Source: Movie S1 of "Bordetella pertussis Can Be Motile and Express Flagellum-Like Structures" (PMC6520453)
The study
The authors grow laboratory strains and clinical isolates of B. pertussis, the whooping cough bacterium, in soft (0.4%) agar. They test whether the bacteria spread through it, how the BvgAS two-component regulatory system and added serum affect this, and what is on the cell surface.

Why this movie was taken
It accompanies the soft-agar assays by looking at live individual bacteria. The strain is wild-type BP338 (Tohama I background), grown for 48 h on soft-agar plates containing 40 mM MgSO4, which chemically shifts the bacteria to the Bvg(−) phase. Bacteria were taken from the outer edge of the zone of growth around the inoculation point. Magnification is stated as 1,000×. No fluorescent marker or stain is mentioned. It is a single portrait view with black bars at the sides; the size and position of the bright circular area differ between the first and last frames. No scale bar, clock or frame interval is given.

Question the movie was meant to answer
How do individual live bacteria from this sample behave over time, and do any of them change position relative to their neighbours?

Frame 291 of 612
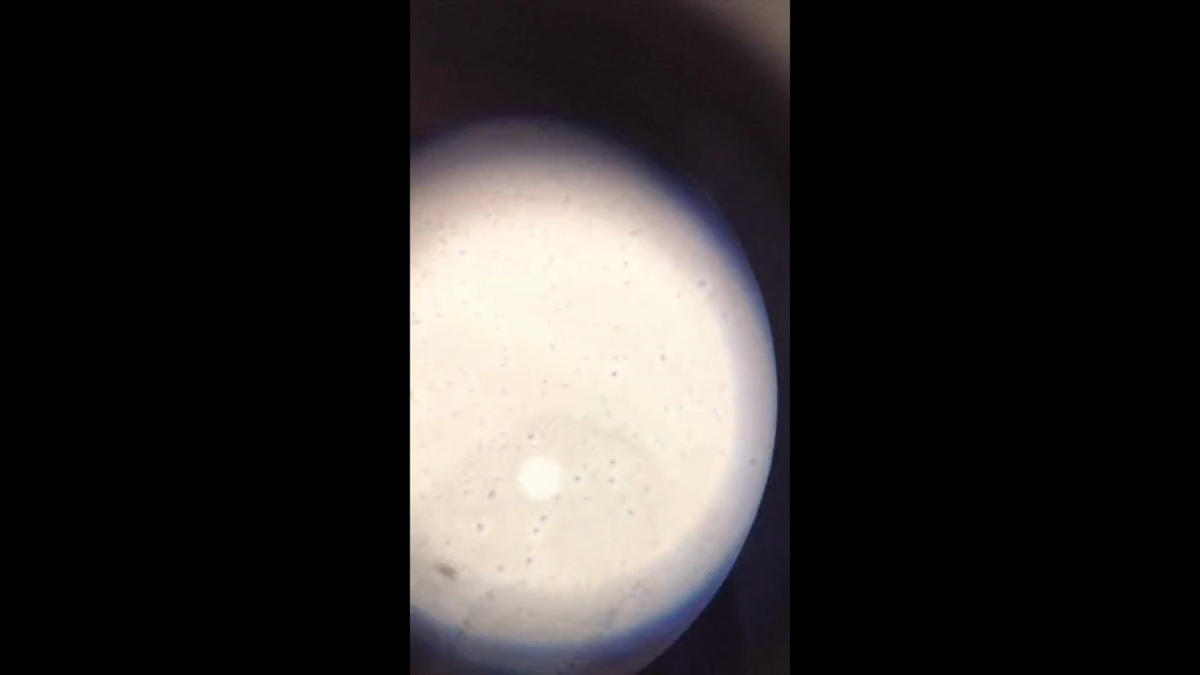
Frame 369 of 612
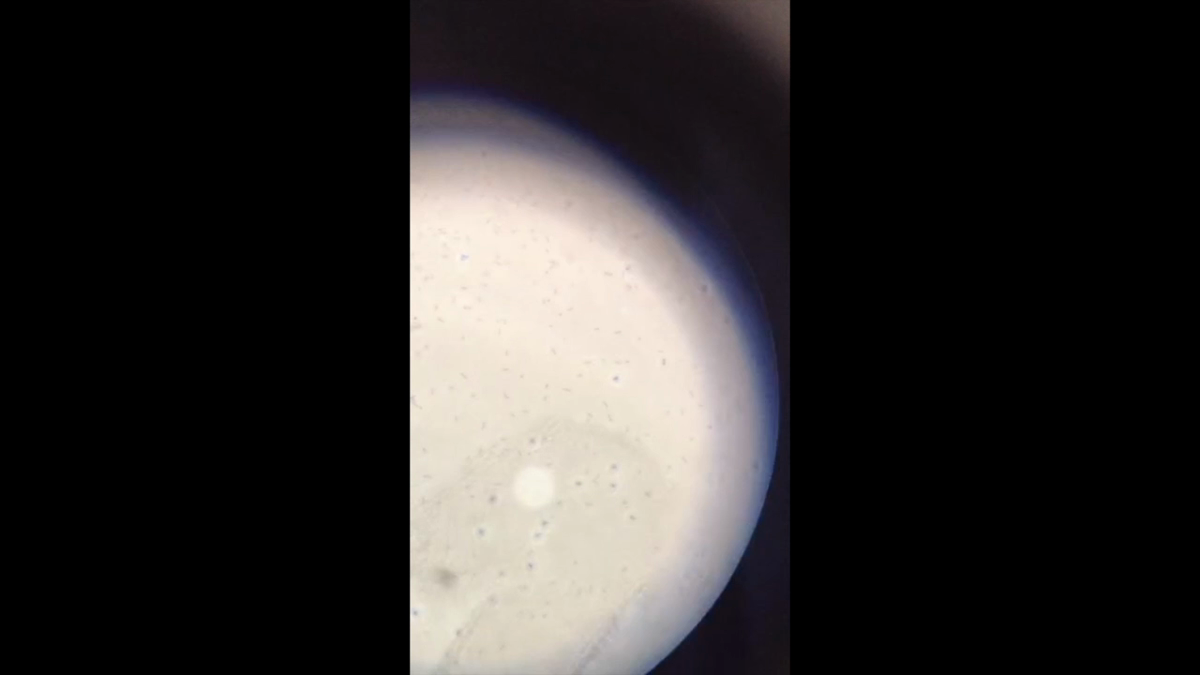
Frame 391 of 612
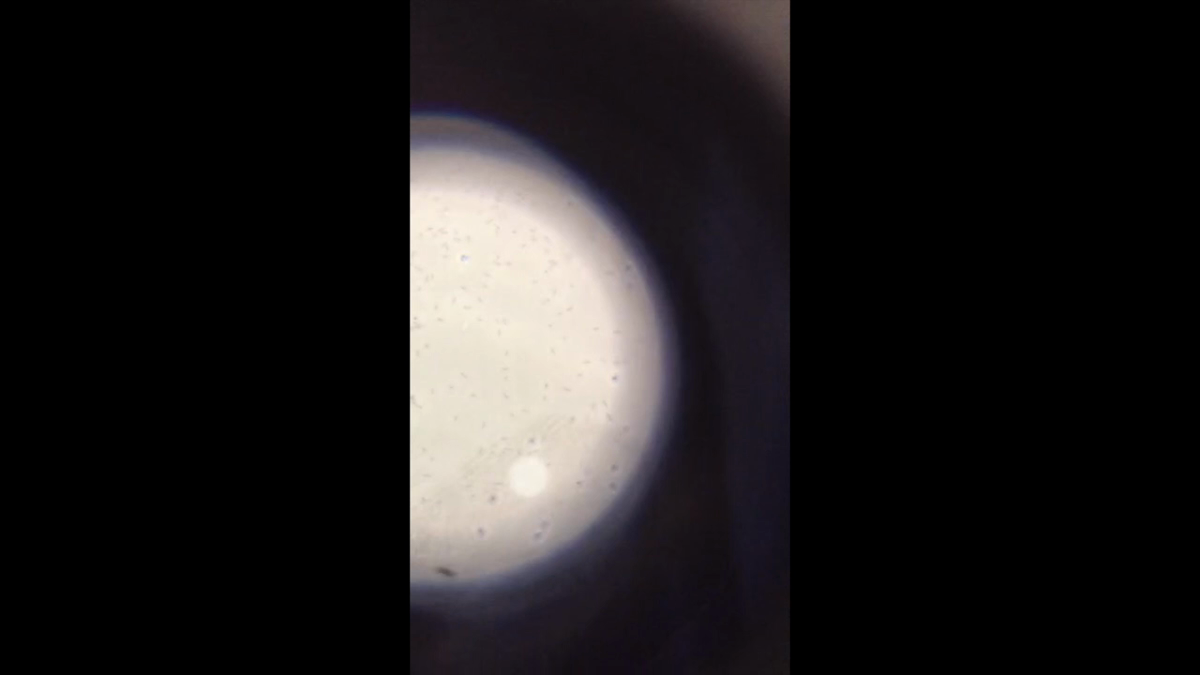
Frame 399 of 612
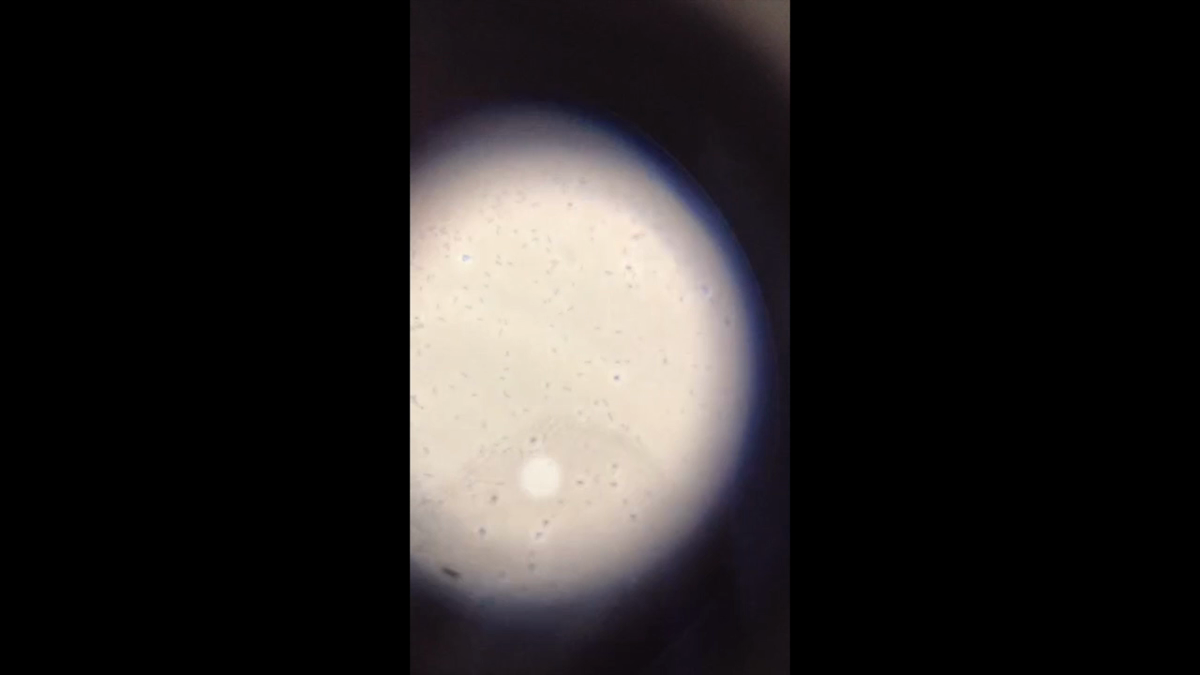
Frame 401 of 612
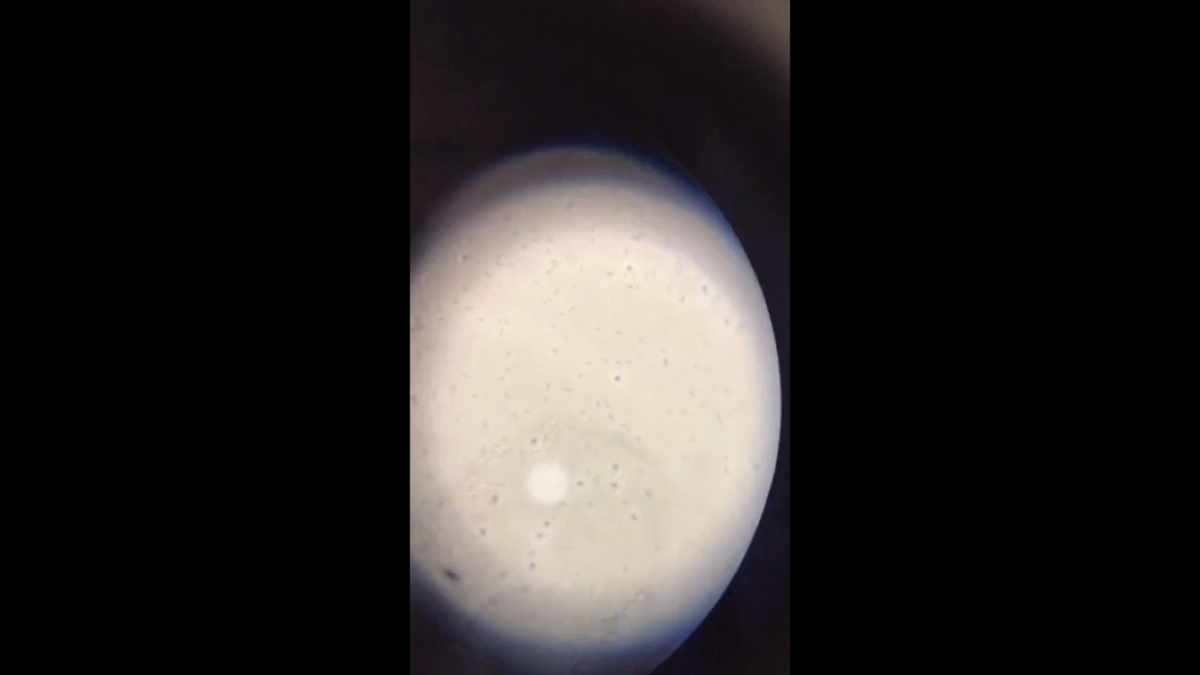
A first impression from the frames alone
Held and swimming cells coexist within a few body lengths, so the population looks split in two. Seen: about ten moving bodies could be followed at a time against roughly 110 held spots in frames 291-369, and swimmers pass within one or two body lengths of rods that stay fixed. Oxygen and sulfate should be nearly the same over that distance. Inference: the split could be nonspecific sticking, filaments sheared off in sampling, or flagellar expression in only a subset (bistability or a phase-variable switch). The last would be the novel case, and the movie cannot select it.

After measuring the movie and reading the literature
Swimming and stuck whooping-cough bacteria lie side by side
In one film of whooping-cough bacteria, 5 to 10 bodies at a time move among about 100 spots that stay fixed; the fixed ones are most simply stuck to a surface, and slow movers in between mean the film does not show two separate kinds of cell.

The cause of the fixed state cannot be tested in this film: there is no blocked glass, flagellin label or second movie. The observation itself holds. After registering the hand-held phone video on its fixed pattern, 104 spots stay put, 98-104 of them in view, while 5-10 bodies move at once in frames 291-363. Most wide-ranging bodies are swimmers: 23 of 27 long tracks have displacement exponents of 1.46-2.27, against 0.37-1.55 for injected walkers of comparable step. Simultaneous headings are unrelated, which rejects flow and camera motion. A bright-spot control gave 4 wide tracks against 39, so a few may be false. Sixteen of 41 tracks pass within about one body of a held spot, in projection, but no closer than chance predicts. Small held rods match movers in contrast, so most are probably cells, although movers look rounder and the 32 haloed spots may include dirt.

'Split in two' is weaker. Between the classes lie 27 slow tracks (22 away from the rim; control 4 and 1), plus 4 near-diffusive long ones. These may be free cells that do not swim. The fixed spots are different again: all keep place with SD under 1 px, whereas 38 of 40 injected free bodies were detected. A cell merely lacking a flagellum should diffuse in buffer, so I infer that held cells are anchored to glass or agar residue. Whether they have flagella is untested. No fixed site was gained or lost among 171, with artificial attachments found in 15 of 15 cases at 40 or more kept frames and 11 of 15 at 20. That means sticking was never witnessed, which counts against my reading, and inheritance cannot be judged. The 10:100 ratio should not be taken as a population fraction.

The paper reports part of this: several moving bacteria, and only about 23% of cells with a flagellum-like structure; it does not count held cells. Edge-derived colonies from unmodulated plates kept the same variable motility, weak evidence against a heritable switch. Cells were diluted in phosphate buffer, so plate gradients are irrelevant on the slide. In Salmonella, where a motility switch was shown, stuck cells were ignored and swimming was compared with drifting. In B. bronchiseptica, flagella help first surface contact, so held need not mean unflagellated.

Conclusion: a real but ordinary wet-mount mixture. A flagellated minority is already published; a switch is possible but untested. The useful next step is to count swimming against free-drifting cells on blocked glass with flagellin labelling.

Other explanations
1) Flagella made by only a subset (bistable, or inefficient export through truncated FlhA). For: about 23% flagellated by EM; authors propose inefficient assembly; slow free tracks exist. Against as cause of the fixed state: bare free cells should drift, 104 of 104 held spots do not. About 40% that it contributes to who swims; about 10% that it alone explains the split.
2) Filaments sheared in sampling. For: usually a single thin flagellum, cells collected and diluted. Against: sheared cells would drift. Untested. About 25% as contributor.
3) Heritable phase variation or mutants. Against: in unmodulated BP338, Bvg(+) and Bvg(-) colonies recovered from spreading edges kept the same variable motility; a plate test in another condition. About 5%.
4) Fixed spots are optical dirt. For: one rigid frame, 32 haloed, no switching in 171 sites, and the dark particle and some edge spots shift with the pupil. Against: 72 small rods match movers in contrast and lie at varied angles. The parallax test did not separate the classes. Likely for some haloed spots; about 10-15% for most rods.
5) Movers are flow, drift or hand motion. Rejected: registration, unrelated headings, 23 of 27 wide tracks near-ballistic. <3%.
6) Oxygen or sulfate differences. Cells were diluted in phosphate buffer before imaging, so plate gradients do not apply on the slide; earlier history may differ. <5%.

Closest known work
Nearest: PMC6520453 (source; opened). Same strain and film; several moving cells and about 23% flagellated. Left as new: only the count of held against moving bodies and the lack of switching in this one film.
PMC4173784 (opened): Salmonella; coexisting motile and nonmotile cells from a bistable switch. Its tracking ignores cells stuck to the slide and compares swimming with drifting cells. Same: mixed isogenic population. Differs: species, genetic tests; stuck cells are not counted as nonmotile.
PMC3495763 (opened): B. bronchiseptica flagella needed for initial surface contact; held cells might even be flagellated. Differs: species and assay.
PMC7003939 (opened): E. albertii, generally reported non-motile; 1-95% of cells swam, by strain. Differs: species.
PMC12805831 (opened): Bordetella c-di-GMP review; passages returned give no single-cell split.
PMC5930307, PMC7909444 (not opened; abstracts): bistable flagella in Salmonella.
Searches for single-cell flagellar heterogeneity in Bordetella found no direct test.

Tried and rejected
Phone drift as the motion (rejected). Bulk flow (rejected). Brownian motion for the wide-ranging tracks (rejected for 23 of 27; not rejected for the 4 others or for slow tracks). My earlier wording that only 4 of 27 were near-diffusive: it rested on an rg cut that removes slow bodies, so I narrowed it. False tracks: 4 wide and 4 slow in the bright control against 39 and 27. Switching: none in 171, with image-level control; stops under about 20 kept frames could be missed. Swimmers attracted to held cells: no, passes slightly farther than chance. Parallax to separate cells from dirt: inconclusive. Physical speeds not given: no clock or scale bar.

